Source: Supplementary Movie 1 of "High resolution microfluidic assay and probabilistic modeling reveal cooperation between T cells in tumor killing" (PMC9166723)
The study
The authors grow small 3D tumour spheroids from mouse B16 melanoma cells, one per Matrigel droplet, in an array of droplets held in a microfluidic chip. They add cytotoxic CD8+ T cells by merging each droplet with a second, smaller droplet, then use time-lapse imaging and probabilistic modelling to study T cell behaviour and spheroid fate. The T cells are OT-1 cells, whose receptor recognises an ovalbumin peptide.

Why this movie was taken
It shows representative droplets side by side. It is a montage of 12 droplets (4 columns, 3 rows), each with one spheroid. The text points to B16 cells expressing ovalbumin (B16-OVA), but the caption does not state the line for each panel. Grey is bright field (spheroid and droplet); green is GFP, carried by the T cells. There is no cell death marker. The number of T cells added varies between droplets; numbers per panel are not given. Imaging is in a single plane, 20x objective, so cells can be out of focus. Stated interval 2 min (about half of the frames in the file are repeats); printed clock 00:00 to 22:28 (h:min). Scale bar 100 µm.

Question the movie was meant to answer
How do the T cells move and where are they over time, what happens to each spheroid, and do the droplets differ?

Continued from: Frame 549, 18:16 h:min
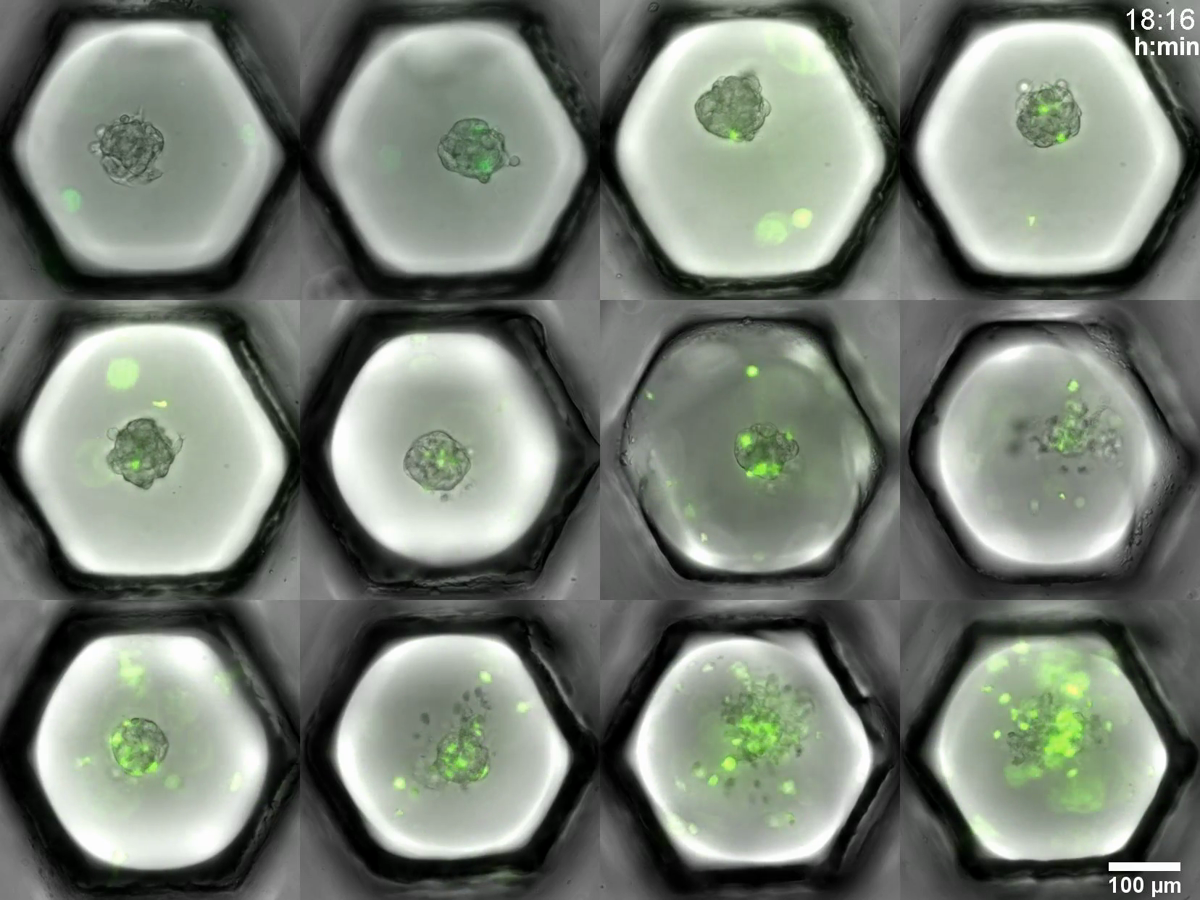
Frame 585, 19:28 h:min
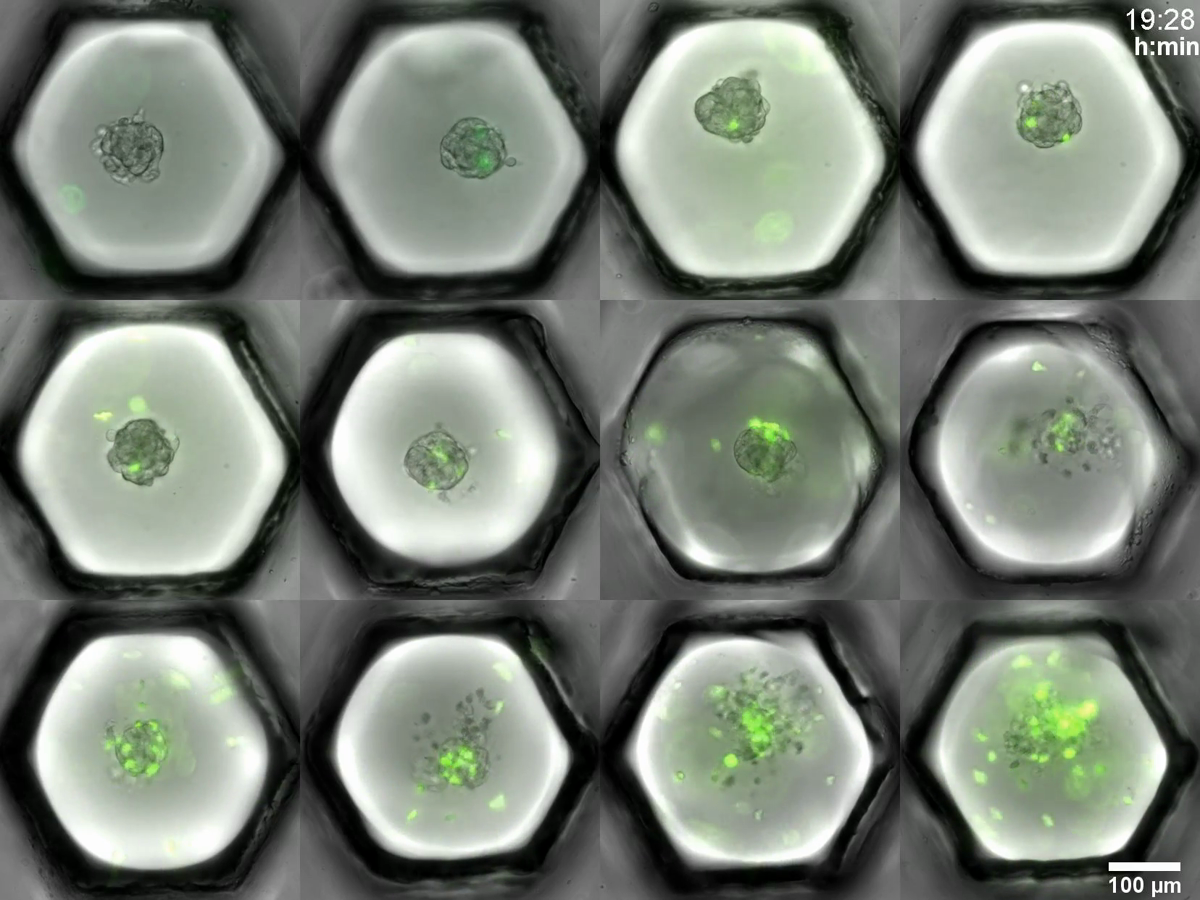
The breakup is progressing where T cells are dense, and it is now reaching the first bottom-row tumour. There, cells bearing T cells bulge from one flank at about 18:48 and stand apart from the compact core as a small clump by 19:20. In the third bottom-row and fourth middle-row droplets, rounded bodies sit farther apart around GFP-bearing cores. Attacked B16 cells are probably losing adhesion and drifting or being pushed outward, though death is unmarked. In the richest droplet, a T cell cluster near the upper margin moves down against the tumour by 18:52–19:16, bringing fresh T cells to a mass whose opposite flank is already separating into dark bodies.

In the third middle-row droplet, T cells shift from the tumour's lower side across or over it (18:28–18:40) and gather on the upper edge by 19:04, where they still are at 19:28. They seem to crawl within the contact and then cluster, perhaps by T cell–T cell adhesion; the main tumour remains cohesive. The second middle-row tumour, long dotted with GFP, stays round with one or two small bodies now just outside it.

The T cell at the third top-row tumour now lies over its lower part and has stayed over an hour, making retention likely.

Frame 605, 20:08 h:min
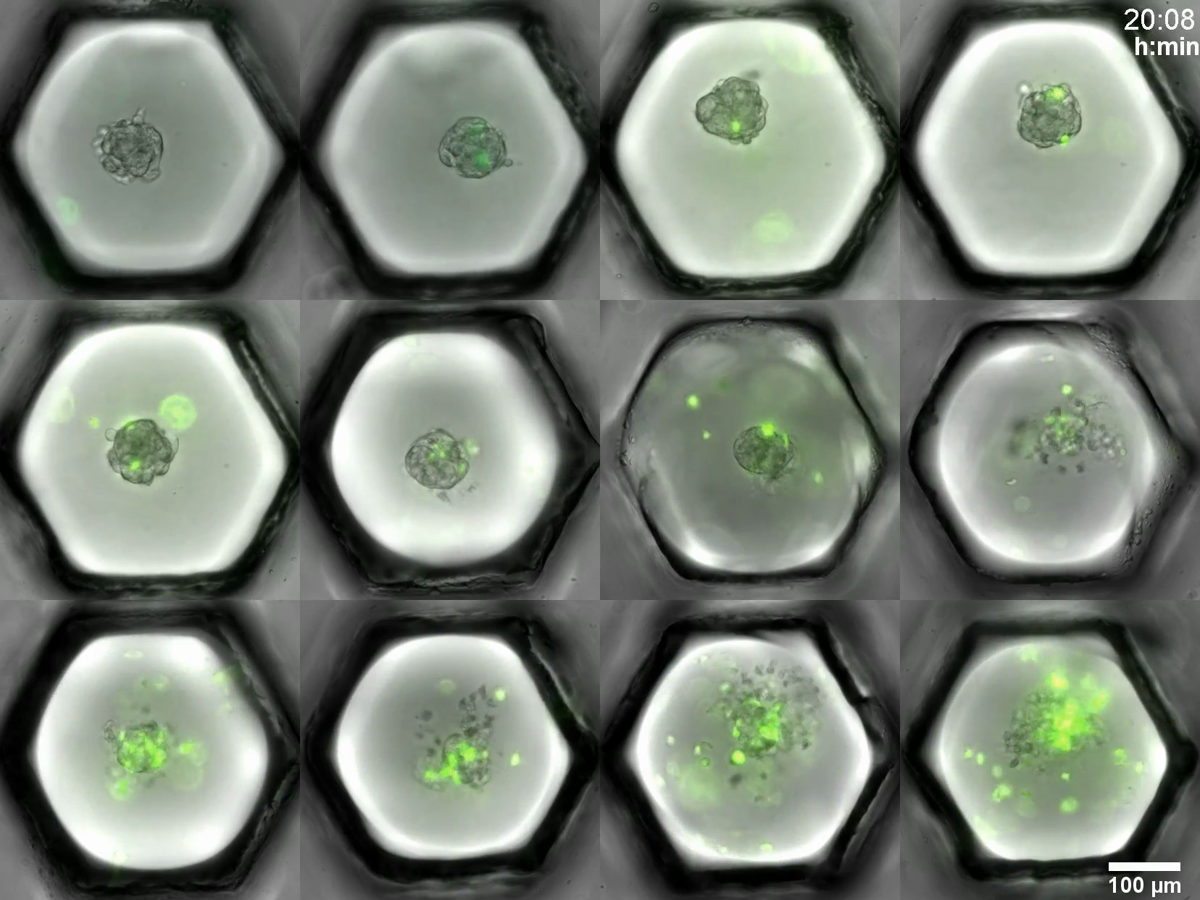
The first bottom-row tumour is losing cohesion. Its shed clump stands farther off, GFP spreads across the core, and between 19:28 and 20:08 the sharp border gives way to an irregular one with dark bodies beyond it. Its T cells had been on the tumour for hours, so cumulative hits are a likely cause, though death is unmarked.

Elsewhere T cells leave a tumour that holds together. In the third middle-row droplet, the cluster on the upper edge loosens: one or two T cells pull off its top at 19:36, and by 20:08 only a compact GFP spot remains, with several T cells in the gel. Some may have detached after completing or failing an attack; granular material lies below, but the main body is intact.

In the richest droplet, T cells from the upper cluster merge with the mass on the tumour's upper side from about 19:44, while dark bodies keep separating on the opposite flank. In the fourth middle-row droplet, GFP over the scattered core dims, so T cells may be leaving the remnant or moving out of focus.

Retention continues at the third top-row tumour, now about two hours without breakup.

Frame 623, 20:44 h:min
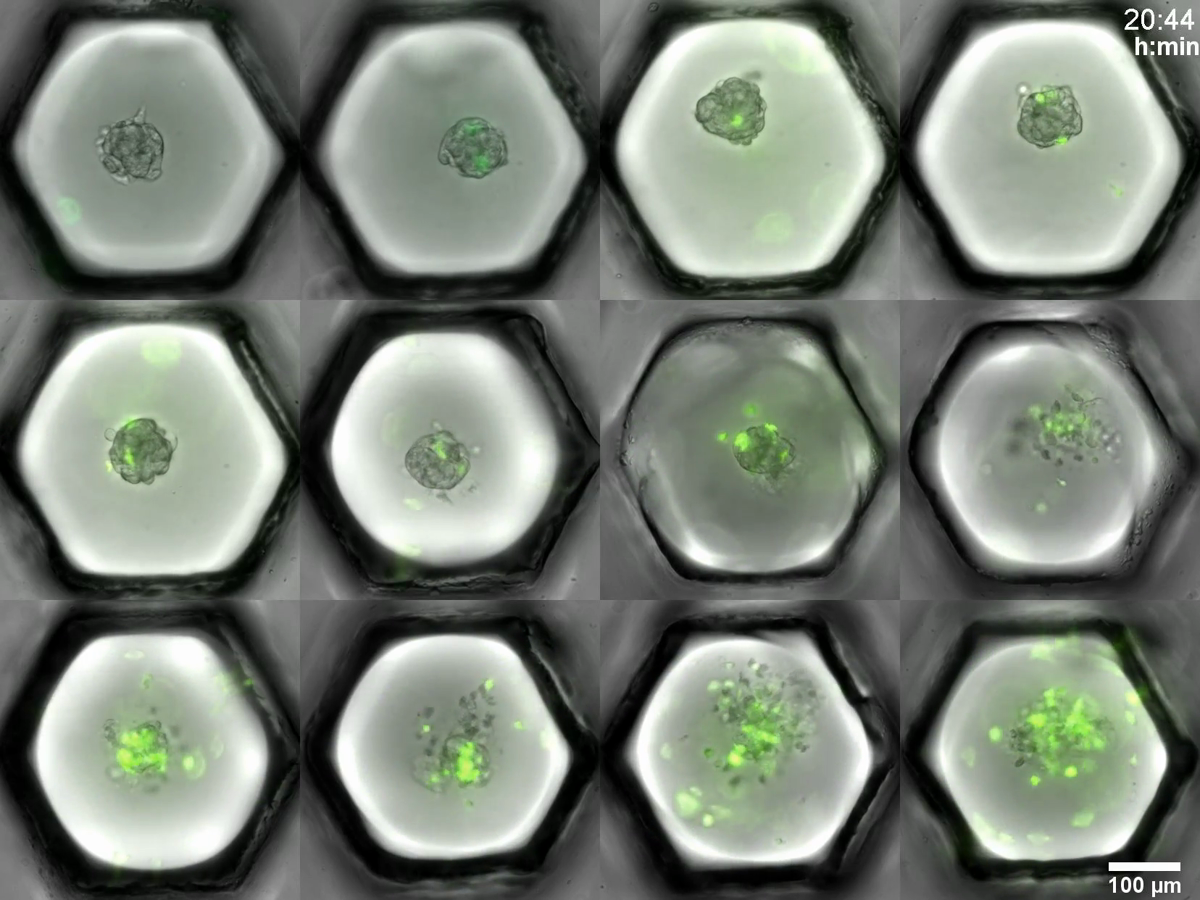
The first bottom-row tumour now breaks apart: between 20:08 and 20:48 its round core opens, with bright T cells across the middle and dark bodies scattered around it. All four bottom-row tumours have therefore lost cohesion, consistent with damage accumulating where T cells are abundant, though death is unmarked.

T cells are returning to a tumour they seemed to be leaving. In the third middle-row droplet, two T cells from the gel move toward the spheroid from 20:16; by 20:44 one lies beside it and the other appears to have joined its edge. Meanwhile the compact spot on the upper edge separates into signals on both shoulders. Contacts are exchanged, and either chance encounter or local chemokine could bring cells back. The main tumour remains cohesive.

Not every encounter leads to capture. A T cell comes from the gel as a blurred disc, sharpens beside the fourth top-row tumour's lower flank at about 20:20, then crawls away (roughly 3–4 µm/min) while the T cells already on the tumour remain.

In the richest droplet, the one-sided mass spreads across the loosened tumour and resolves into cell-sized spots, some among the dark bodies. Loss of cohesion probably opens paths to more targets. GFP over the fourth middle-row remnant brightens again, making lasting T cell departure there less likely.

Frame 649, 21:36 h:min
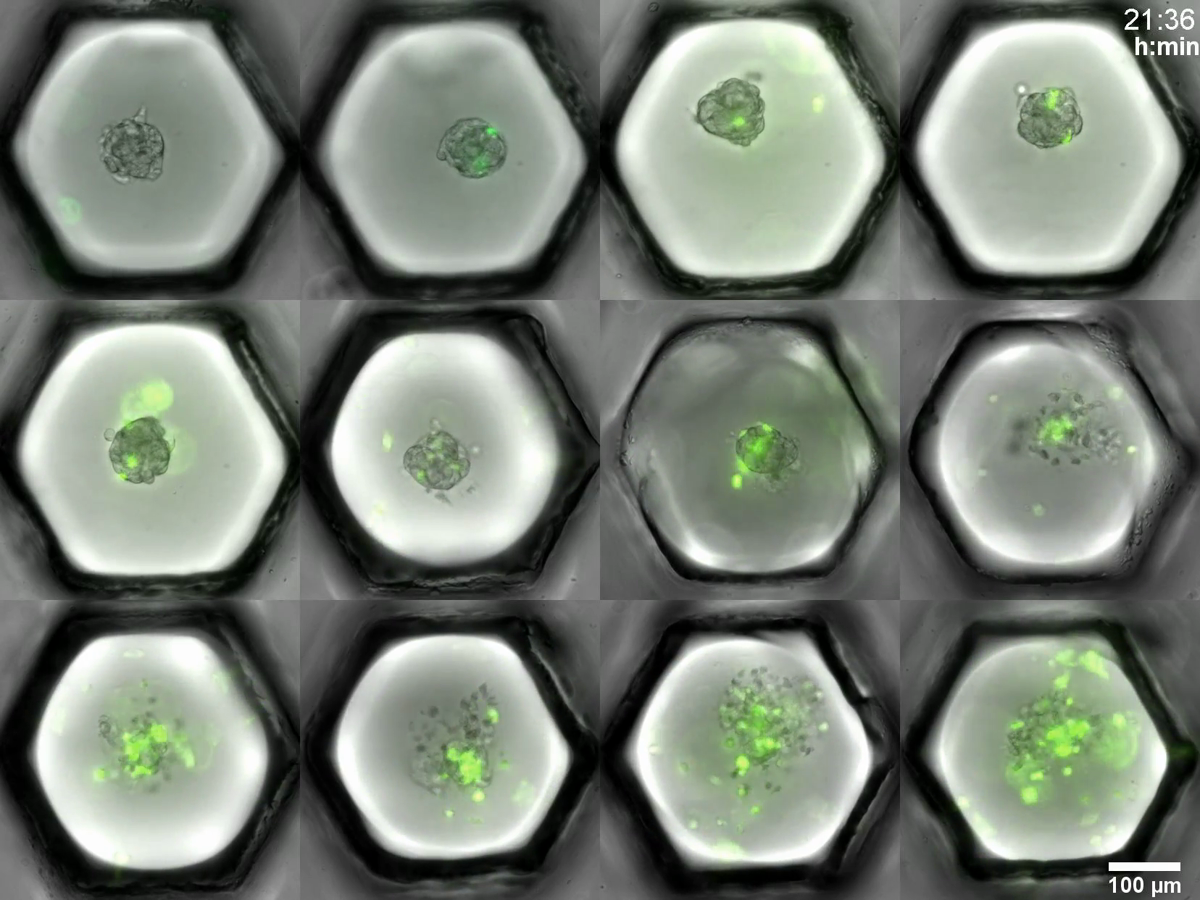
The first bottom-row tumour keeps dispersing. By 21:36 its opened core has become separated dark bodies with GFP spots between and around them. This tumour held together for hours under many T cells before giving way, which fits slow accumulation of repeated hits better than resistance, though death is unmarked.

The second middle-row tumour, which has carried several GFP spots since about 10:00, is now changing too: buds project from its once round border and small bodies lie just outside it. This may be early loosening, or tumour cells starting to spread into the gel.

In the third middle-row droplet, T cells crawl while staying in contact. The signal on one shoulder passes down the flank (20:52–21:12) to the lower edge by about 21:20, while GFP also builds over the tumour's middle. These cells may be sampling several targets; the main body stays cohesive.

In the richest droplet, large T cell clumps reappear near the upper margin from about 21:04 and along one side, while many T cells remain among the tumour remnants. Swarming and retention therefore coexist; cells entering focus could add to the clumps.

Retention at the third top-row tumour now exceeds three and a half hours without breakup, so one lasting contact is not visibly enough.

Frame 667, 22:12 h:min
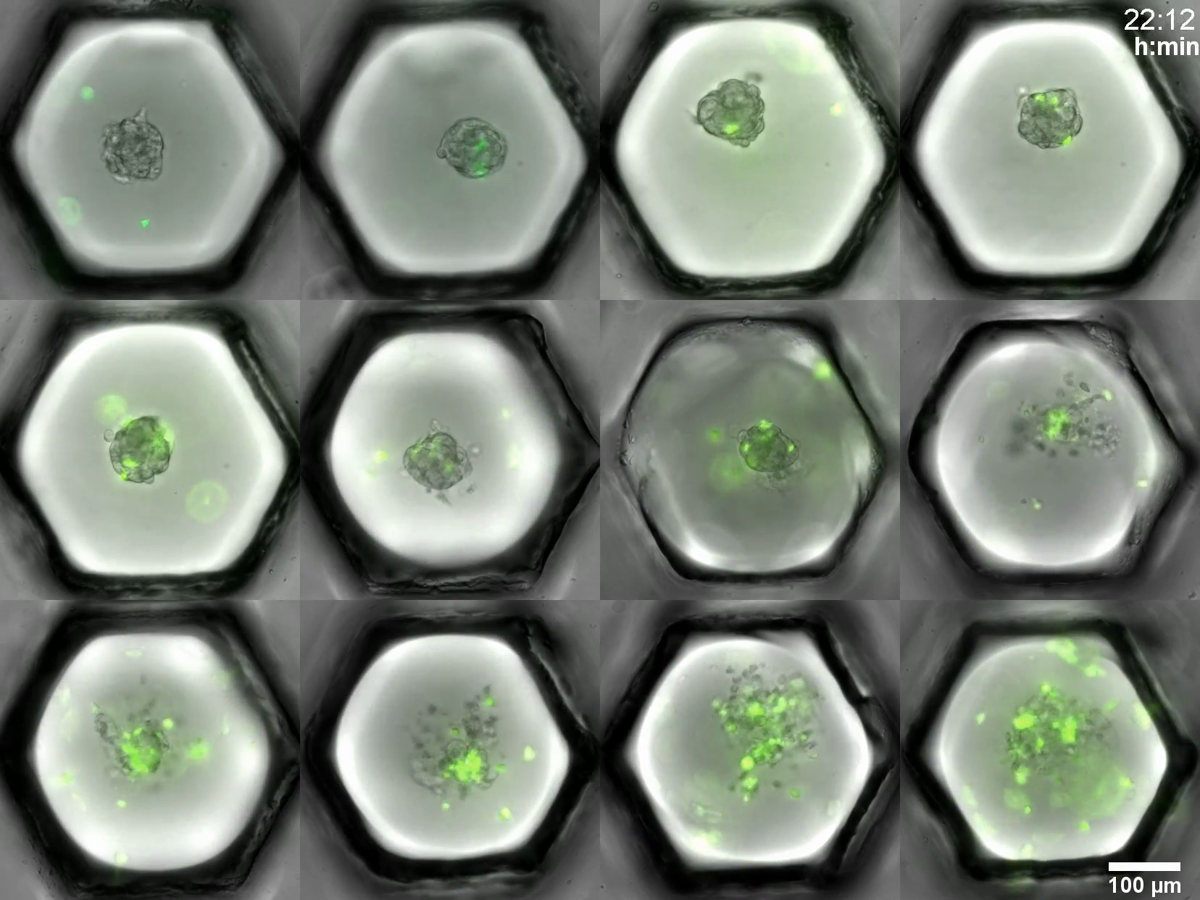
Where tumours have lost cohesion, T cells are now spreading among the remnants instead of staying in one mass. In the third bottom-row droplet, GFP that was mostly over the core extends by 22:08–22:12 as separate spots through the dark bodies on its upper side. In the richest droplet, the mass on the remnant splits into cell-sized signals from about 22:00, and the clump near the upper margin shrinks. Loosened targets probably let T cells pass between them, and cells whose targets are dead may resume crawling; death is unmarked.

In the third middle-row droplet, one T cell leaves the lower edge by 21:44. The broad GFP over the tumour then fades while blurred GFP appears beside it, leaving sharp spots on the edges. Part of that central signal was therefore probably cells above or below, not cells sampling targets as I suggested. The main tumour remains cohesive. The second middle-row tumour becomes more irregular, with another bud on one flank by about 21:52.

T cells search the first top-row gel without reaching its intact tumour, and the third keeps its T cell.

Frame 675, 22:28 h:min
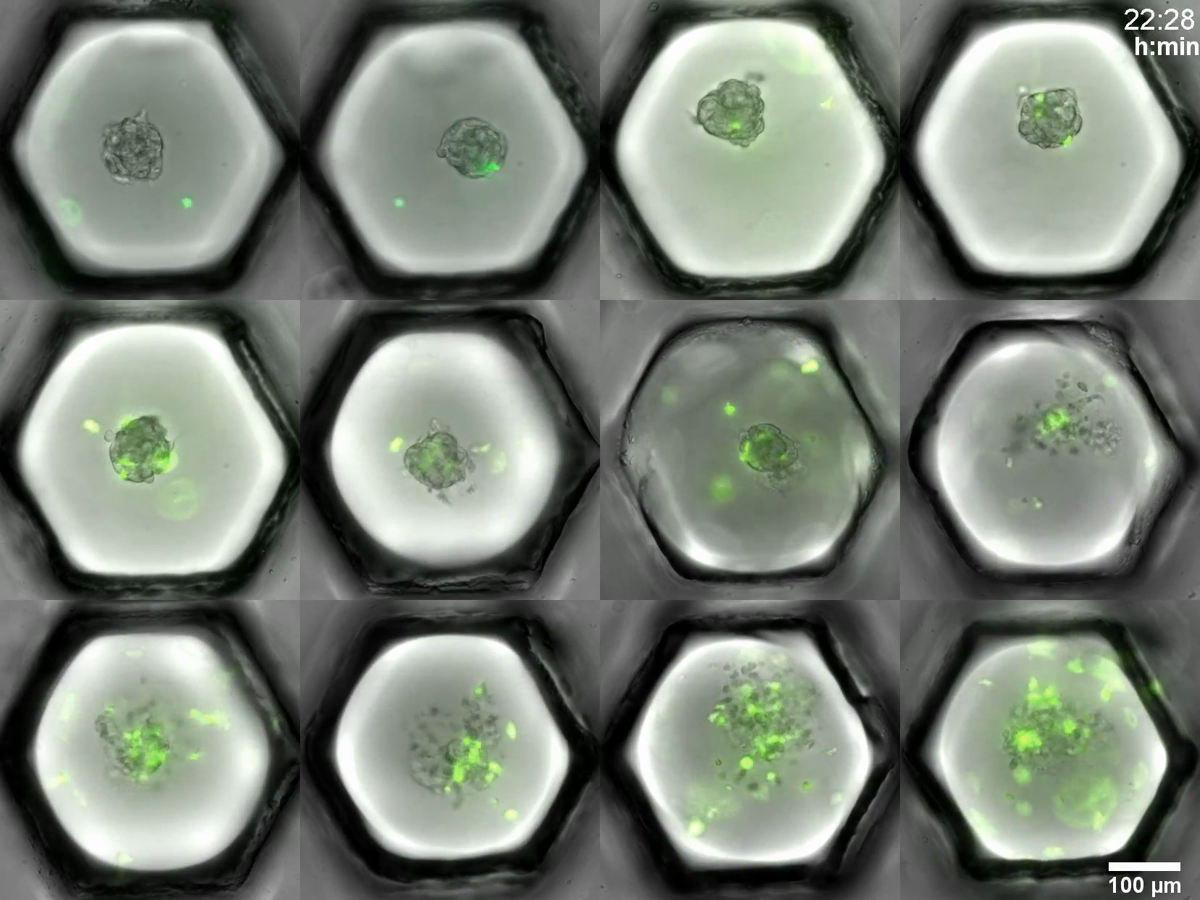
By the end, T cells are still exchanging contacts while the tumour outcomes differ. The four bottom-row tumours and the fourth middle-row one have lost cohesion. The second middle-row tumour has budded and shed a few bodies, the third has a little granular material beside it, and both keep a compact main body. The top-row and first middle-row tumours are intact. Breakup mostly accompanies abundant T cells, consistent with cumulative perforin/granzyme hits, but the fourth middle-row tumour broke up with fewer visible T cells. Contact duration, tumour susceptibility or antigen level may therefore matter too; death is unmarked.

In the richest droplet, T cells regroup on the upper side of the remnant while others spread along the margin as separate clumps, so the shrinking clump I described was redistributing. In the second bottom-row droplet, GFP extends farther among the dark bodies.

In the third middle-row droplet, GFP disappears from the upper edge by 22:20 and shifts toward one flank, while a nearby T cell moves away through the gel. A T cell in the first top-row gel keeps searching at roughly 4 µm/min. GFP on the third top-row tumour dims, so its T cell may be leaving or shifting focus.

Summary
OT-1 T cells searched the gel, contacted B16 spheroids and, in some droplets, accumulated until tumours lost cohesion. At 00:00 the tumours were intact and most visible T cells lay near the droplet margins. Over the first 3 h T cells dispersed, and many passed tumours without stopping. In the richest droplet (last of the bottom row) a T cell cluster moved from the margin onto the tumour from about 03:00; clusters then massed on it, loosened and massed again (for example 07:52, 13:52, 15:52).

Small rounded bodies stood out from the fourth middle-row tumour from about 09:00 and were clearly detached by 13:28. They multiplied around the third bottom-row tumour from 14:08. The second bottom-row tumour began shedding at about 15:04, the richest was loosening by 15:52–16:56, and the first bottom-row opened between 20:08 and 20:48. Antigen recognition, known to stop T cells and trigger perforin and granzyme release, probably drove this; neither recognition nor death is directly shown here. At 22:28 five tumours had broken up, the second middle-row had budded and shed a few bodies, and the others kept a compact main body, several carrying T cells.

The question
The movie answers it largely. T cells crawl mostly at 1–5 µm/min, with one crossing at about 7, move between gel and tumour, and stay on tumours for minutes to hours while often still moving (00:32, 06:44, 13:52). Fate differs clearly: the whole bottom row and the fourth middle-row tumour fragment, the top row and first middle-row tumour do not, and the second and third middle-row show only minor losses. Breakup mostly accompanies abundant T cells, but the richest droplet was not first. Single-plane imaging cannot separate T cells inside the tumour from those above or below. Without a death marker, panel identities or T cell counts, this movie alone establishes neither killing nor its antigen dependence. The paper's other movies support both: in Supplementary Movie 5 caspase-3/7 signal accompanies fragmentation, and in Supplementary Movie 3 the B16-WT spheroid neither accumulates T cells nor fragments.

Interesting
1. Top-row and first middle-row tumours withdraw most pointed extensions and become rounder (00:00 versus 13:52 and 22:28), even the first top-row tumour, which had only brief visible contacts. The B16-WT spheroid of Supplementary Movie 3 also draws in its protruding cells, so antigen recognition may not be needed; spontaneous compaction or changed matrix after merging is likelier than a factor from activated T cells. The change is clear, its cause uncertain. Test T cell-free merged droplets and IFN-γ blockade.

2. The richest droplet repeatedly gathers and releases T cells. This could reflect reversible LFA-1/ICAM-1 adhesion or CCL3/CCL4 recruitment through CCR5 (PMC7669268). I am fairly sure of the cycles, though focus contributes. Test with 3D tracking, LFA-1 or CCR5 blockade, and ovalbumin-negative tumours.

3. The fourth middle-row tumour sheds cells early although GFP covers only about a fifth of it at 13:12, as on the first middle-row tumour, which stays whole. In other 3D work most single OT-1 contacts left B16-OVA cells alive, and death needed several hits close in time (PMC8410835). Hit rate, antigen level or pre-existing fragility could therefore differ. The contrast is clear, the explanation a guess. Test with death and calcium reporters, counted T cells and measured peptide–MHC.

